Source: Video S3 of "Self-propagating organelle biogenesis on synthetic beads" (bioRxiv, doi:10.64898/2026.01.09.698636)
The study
The authors inject synthetic 1 µm beads, coated with a nanobody that captures one chosen tagged centrosome protein or a pair of them, into living syncytial Drosophila embryos and film how the beads behave beside the embryo's own centrosomes.

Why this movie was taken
It is a long overview of one embryo injected with anti-GFP-nanobody beads. The embryo expresses Sas-6-GFP and Ana2-GFP (green; centriole assembly proteins at endogenous levels, captured by the beads and also present at the embryo's own centrosomes) and Jupiter-mCherry (magenta; microtubules). A magnet drew the beads to the cortex. In normal development, nuclei and centrosomes reach the cortex at about nuclear cycle 10, and the embryo cellularises in cycle 14. Single merged panel, spinning-disk confocal; the methods describe maximum projections of 41 planes 0.5 µm apart. Time zero is about 10-20 min after injection; the printed clock runs to 1:56:30 (h:min:s), about 30 s per frame. Scale bar 20 µm.

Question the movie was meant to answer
How do beads carrying Sas-6 and Ana2, and the microtubules around them, behave over time compared with the embryo's own centrosomes?

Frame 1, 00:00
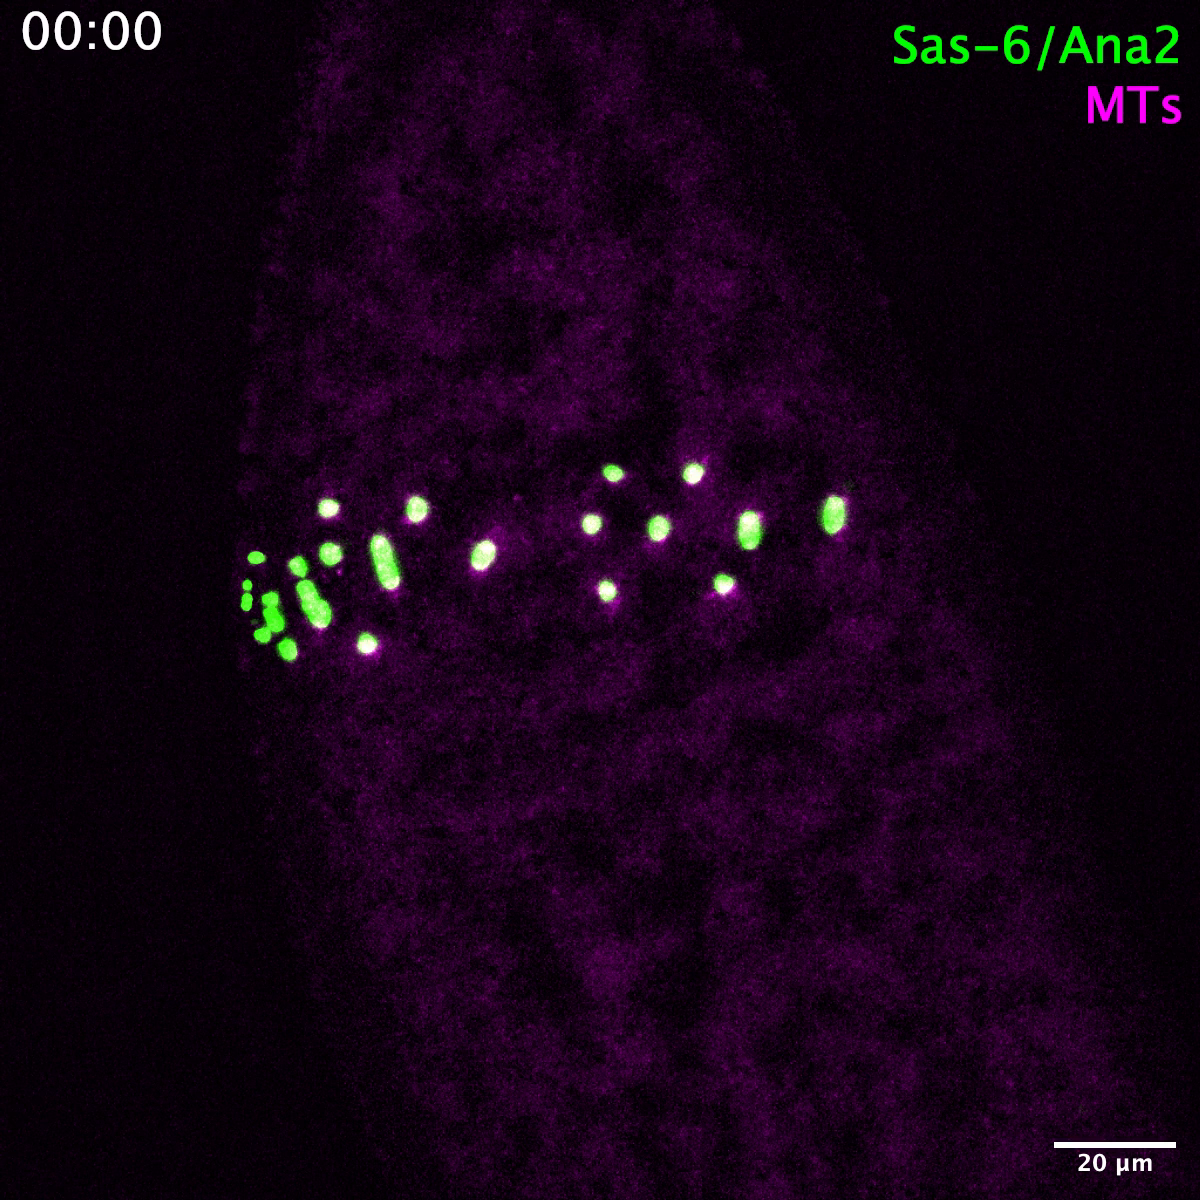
The early fly embryo is a syncytium: its nuclei divide rapidly in one shared cytoplasm, each with centrosomes that organise the microtubules separating the chromosomes. Normally a centrosome forms around a centriole. Sas-6 and Ana2 build the cartwheel of a new centriole, and from other work the mature centriole then recruits pericentriolar material, which nucleates microtubules. Here the nanobody beads concentrate Sas-6 and Ana2 on an artificial surface, testing whether these two proteins are enough to start that pathway and keep pace with the embryo's own centrosomes.

The embryo is probably before cycle 10, because its cortex shows only diffuse, patchy Jupiter, with no spindles, asters or paired centrosomes away from the beads. The beads already hold abundant Sas-6/Ana2, and lie singly or in clumps in a band across the cortex. Many have also gathered Jupiter, as caps or short tufts, often on one side, so microtubule organisation seems to have begun in the 10-20 minutes since injection. The crowded beads at the embryo's edge are bright for Sas-6/Ana2 yet carry little Jupiter, which argues against simple bleed-through. Why they lag is unclear; poorer access to cytoplasm is one guess. Whether the beads contain centriole-like structures cannot be judged here.

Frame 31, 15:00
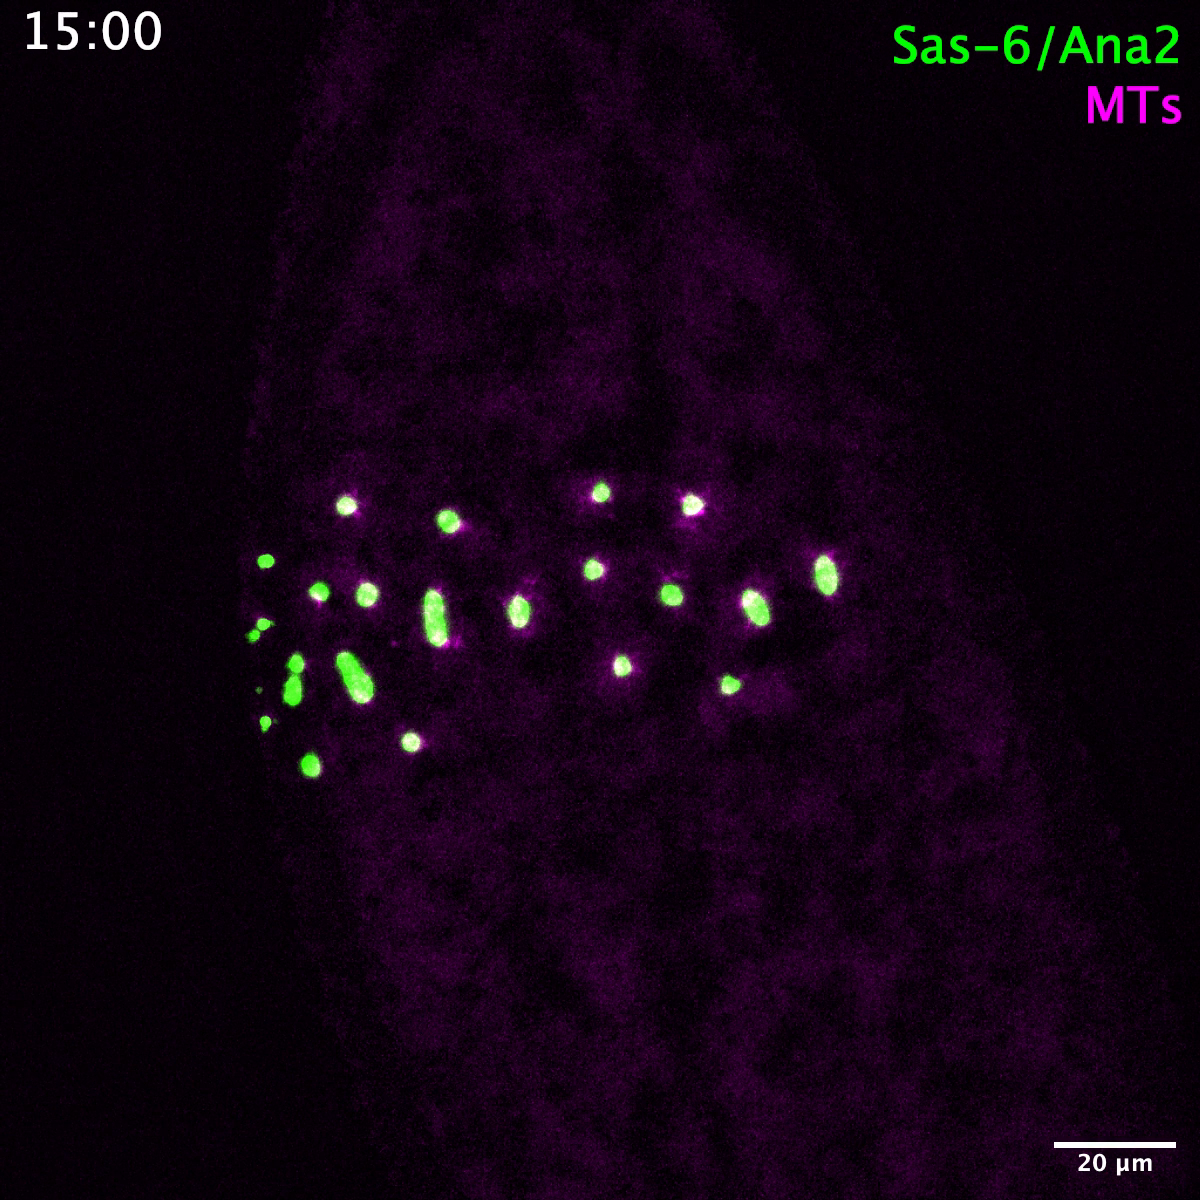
The beads' ability to organise microtubules rises and falls rather than simply building up. Jupiter on the inner beads is strong near 1:00, weak by 5:00, strongest near 9:00, weak again by 12:00-12:30 and recovering at 15:00 as short, ragged tufts, while Sas-6/Ana2 stays abundant. This spacing of about 7-8 minutes resembles the early nuclear cycles known from other work, so the shared Cdk/cyclin clock is probably tuning nucleation on the beads. The caps at time zero may therefore have been one phase of a cycle. The edge beads still carry little Jupiter.

The cytoplasm seems to pulse in the same rhythm. Beads move several micrometres toward one end of the embryo until about 2:00, drift back, and move the same way again until about 10:00. Those nearer that end move further, so the band spreads along the embryo's long axis, some neighbours going from about 20 to 30 µm apart, while tight clumps stay joined. In other work, cortical contractions drive such cycle-timed axial flows, mainly in cycles 4-6 [PMC10645513], so flow explains the motion better than microtubule pushing, which could still contribute. No endogenous spindles or centrosomes are visible at the cortex yet.

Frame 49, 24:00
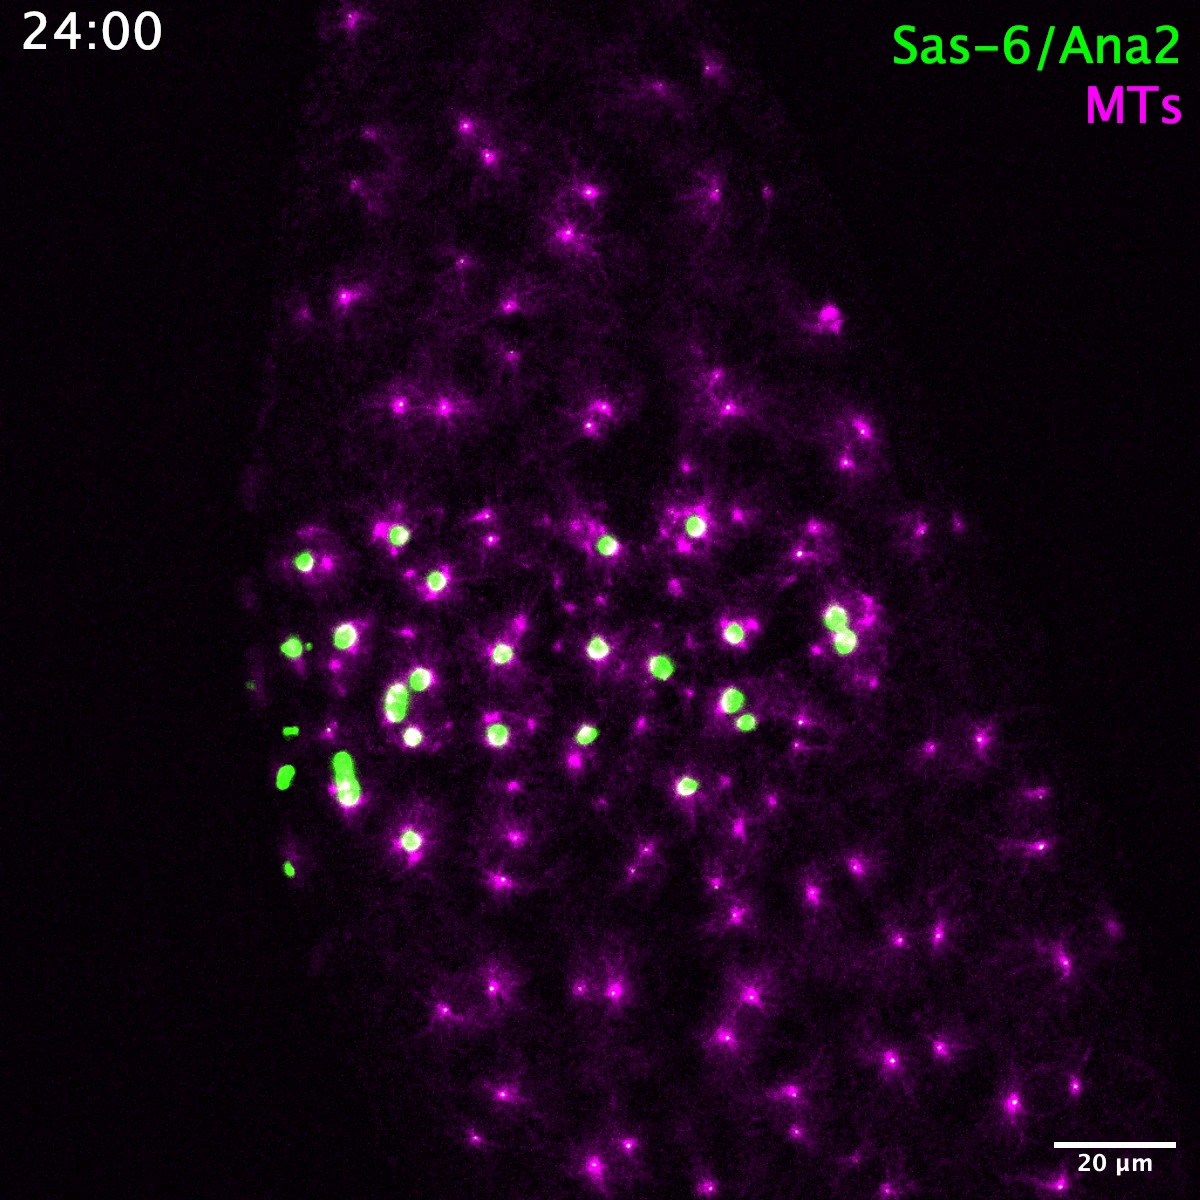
The embryo's nuclei and centrosomes reach the cortex during a mitosis, probably of cycle 9, and then begin cycle 10. The first isolated Jupiter foci away from the beads appear at 16:00, a few spindles form by about 18:30, and they elongate by 21:00 as their chromosomes presumably segregate. Broad asters then fill the cortex by 22:30 and become compact, often paired asters by 24:00, some with a small Sas-6/Ana2 dot at the centre.

The beads keep time with this division. Their Jupiter peaks near 16:30, is lowest at about 20:00-20:30 while spindles are present, and recovers as the spindles elongate. That strengthens the case for shared cell-cycle control; so few spindles could hardly compete much for microtubule components. By 24:00 many inner beads carry asters, while several edge beads still lag.

From about 15:30-16:30 the tufts on several beads loosen and small Jupiter foci separate from them, mostly without obvious Sas-6/Ana2, before endogenous asters generally arrive. These foci dim in mitosis and brighten afterwards, as the beads do, so they probably carry organising material shed by the beads. Some bead clumps also come apart: one pair splits by 16:30 and moves further apart by 18:00, perhaps driven by microtubules.

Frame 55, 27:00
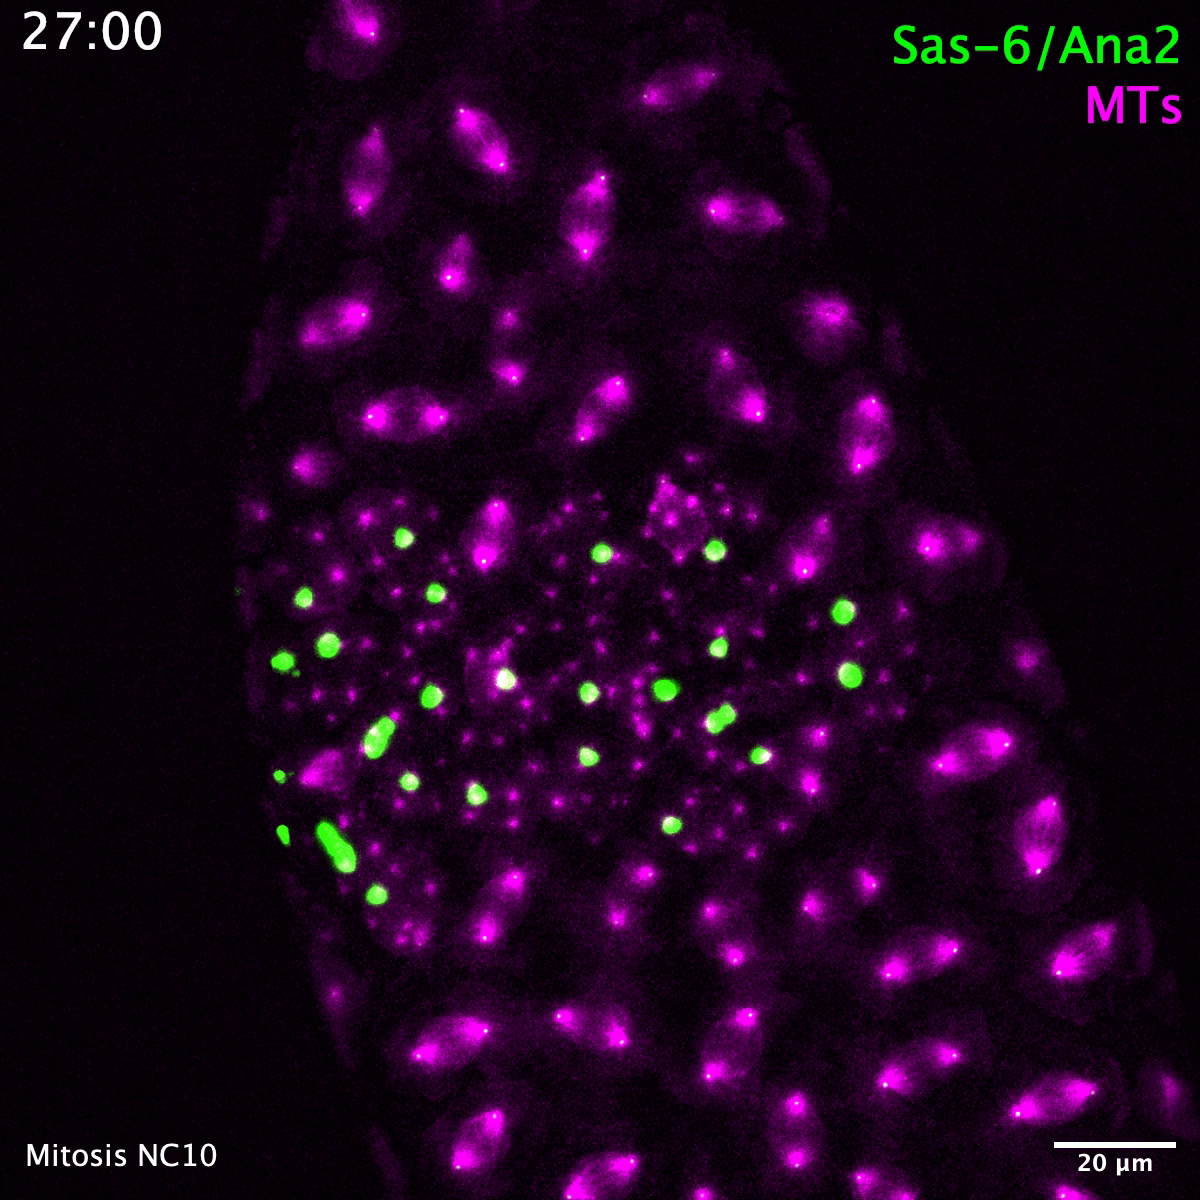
The embryo enters mitosis of cycle 10, as the movie's label confirms. The paired centrosomes first lose their long astral microtubules and become compact. Jupiter then fills the oval nuclear regions between them by about 26:00, probably as the nuclear envelope becomes permeable, and bipolar spindles form by 27:00, many with Sas-6/Ana2 dots at their poles. Spindles assemble a little later beside the bead zone, perhaps because of the normal mitotic wave or local interference from the beads.

The beads lose most of their Jupiter while keeping Sas-6/Ana2. Much of this loss precedes the spindles, making competition with them a less likely main cause and favouring cell-cycle control. It may be a stronger form of what centrosomes do: in other work, fly centrosomes also shed microtubule-organising proteins just before nuclear envelope breakdown, as high Cdk/cyclin activity blocks their recruitment [PMC10898259]. The endogenous centrosomes keep bright, focused microtubules here, partly because spindles form between them.

Distinct Jupiter foci nearly double among the beads, mostly without obvious Sas-6/Ana2, so bead-derived organisers seem to accumulate. Some surround nuclear regions, and one such region forms an irregular, many-pointed array, so the foci may act as extra poles. Most beads sit outside spindles; one adjoins a Jupiter-rich array.

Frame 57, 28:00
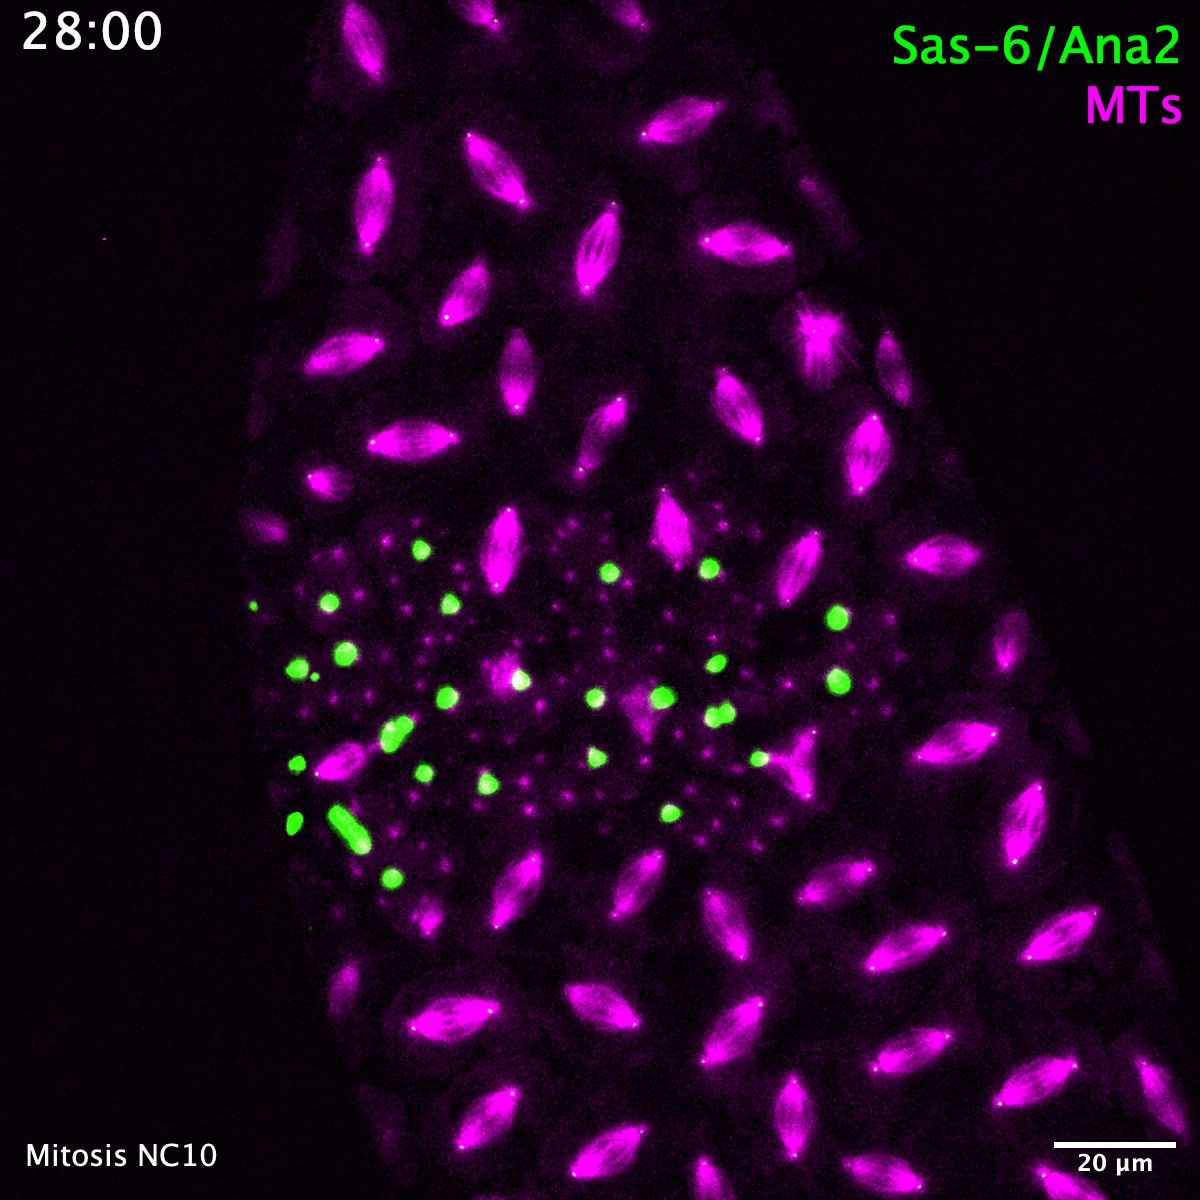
The endogenous spindles finish assembling, probably reaching metaphase: microtubules that were concentrated near the poles become dense, tapered bundles spanning pole to pole. Those that lagged next to the bead zone catch up by 27:30, so any local delay is brief.

One bead now appears to serve as a spindle pole. At 27:00 it sat beside two separated Jupiter foci. By 27:30 these were joined, with an arm reaching toward the bead, and by 28:00 the array is three-pointed with the bead at one tip. The bead may have nucleated that arm, or spindle microtubules may have captured and focused on it. Other small, irregular arrays form against beads nearby. Most isolated beads still carry little Jupiter, so full microtubule organisation probably depends on a nearby nucleus as well as the bead.

The many-pointed array condenses into a nearly bipolar spindle, probably as motors cluster its poles, so its extra poles were largely transient. The scattered Jupiter foci fade, as mitosis weakens nucleation or spindles draw away components.

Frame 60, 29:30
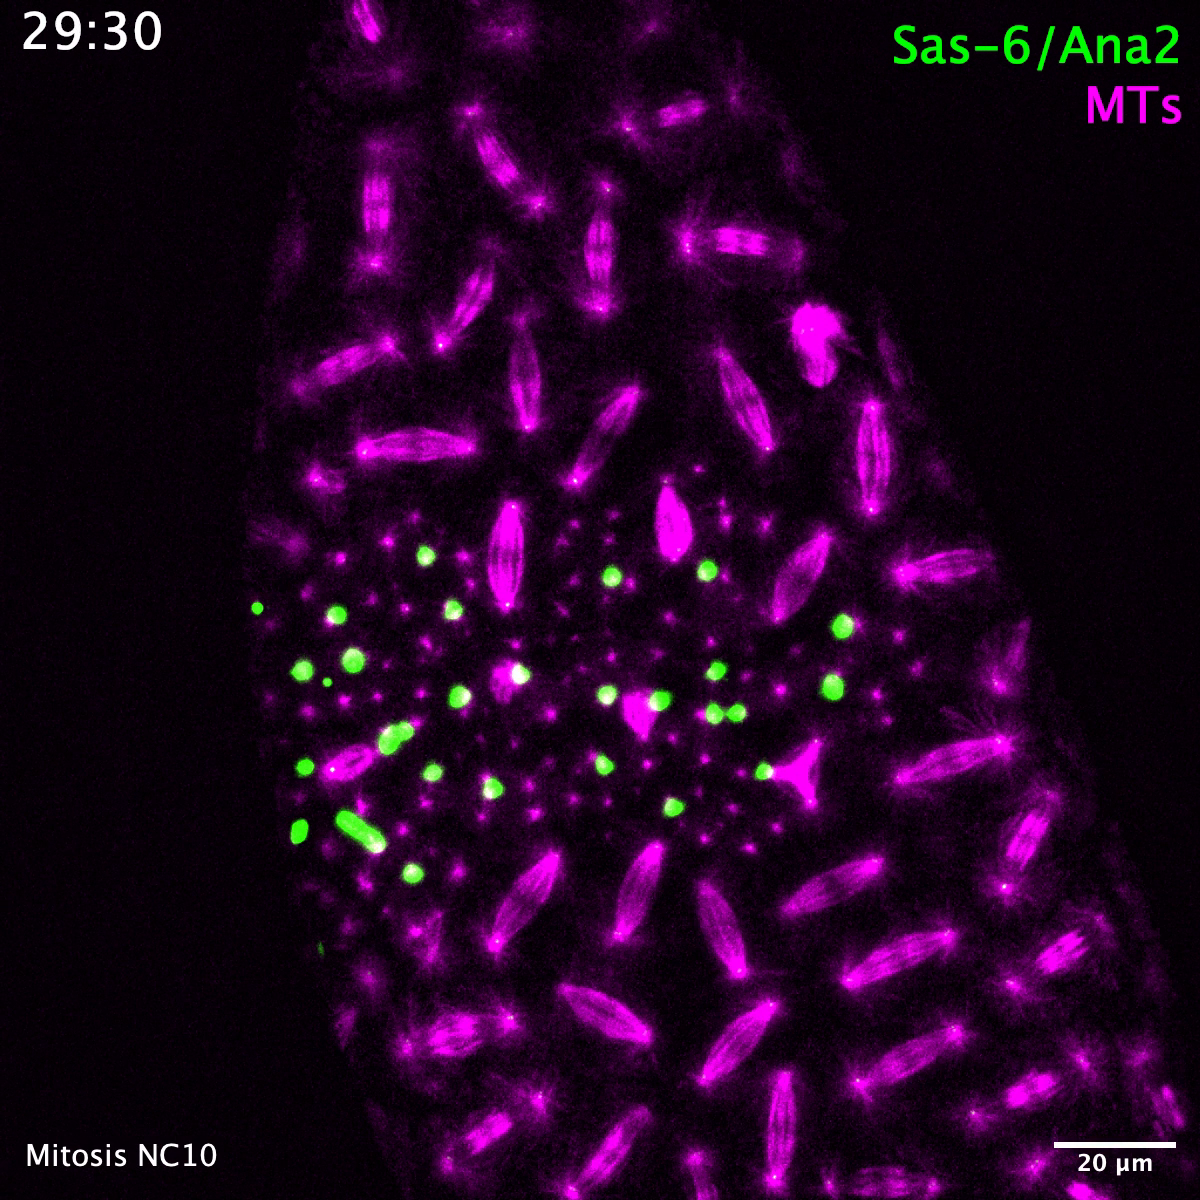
The embryo leaves metaphase and enters anaphase as a wave. Spindles hold a steady metaphase shape until about 29:00. By 29:30 those farthest from the beads have elongated, some from about 15 to 20 µm, with Jupiter concentrated in the midzone and astral microtubules regrowing at their poles. Falling Cdk activity probably drives this switch. Spindles nearer the beads are only starting to elongate or remain compact. From other work, mitotic waves often run from the embryo's ends toward its middle, so the beads need not cause the lag.

The bead-associated three-pointed array keeps its shape and does not elongate, with the bead still at one tip and Sas-6/Ana2 dots at the other two. The bead therefore seems to be a stable extra pole, and a checkpoint delay is possible, though the lagging wave could explain it too.

Jupiter foci among the beads brighten again while spindles remain dense, favouring cell-cycle control over competition for components. Most beads still carry only small caps, so the foci recover sooner than the beads. An irregular array far from the beads is fan-shaped rather than bipolar: its two Sas-6/Ana2 dots lie only 1-2 µm apart at one end, so its centrosomes probably failed to separate. Not every spindle defect here requires a neighbouring bead.

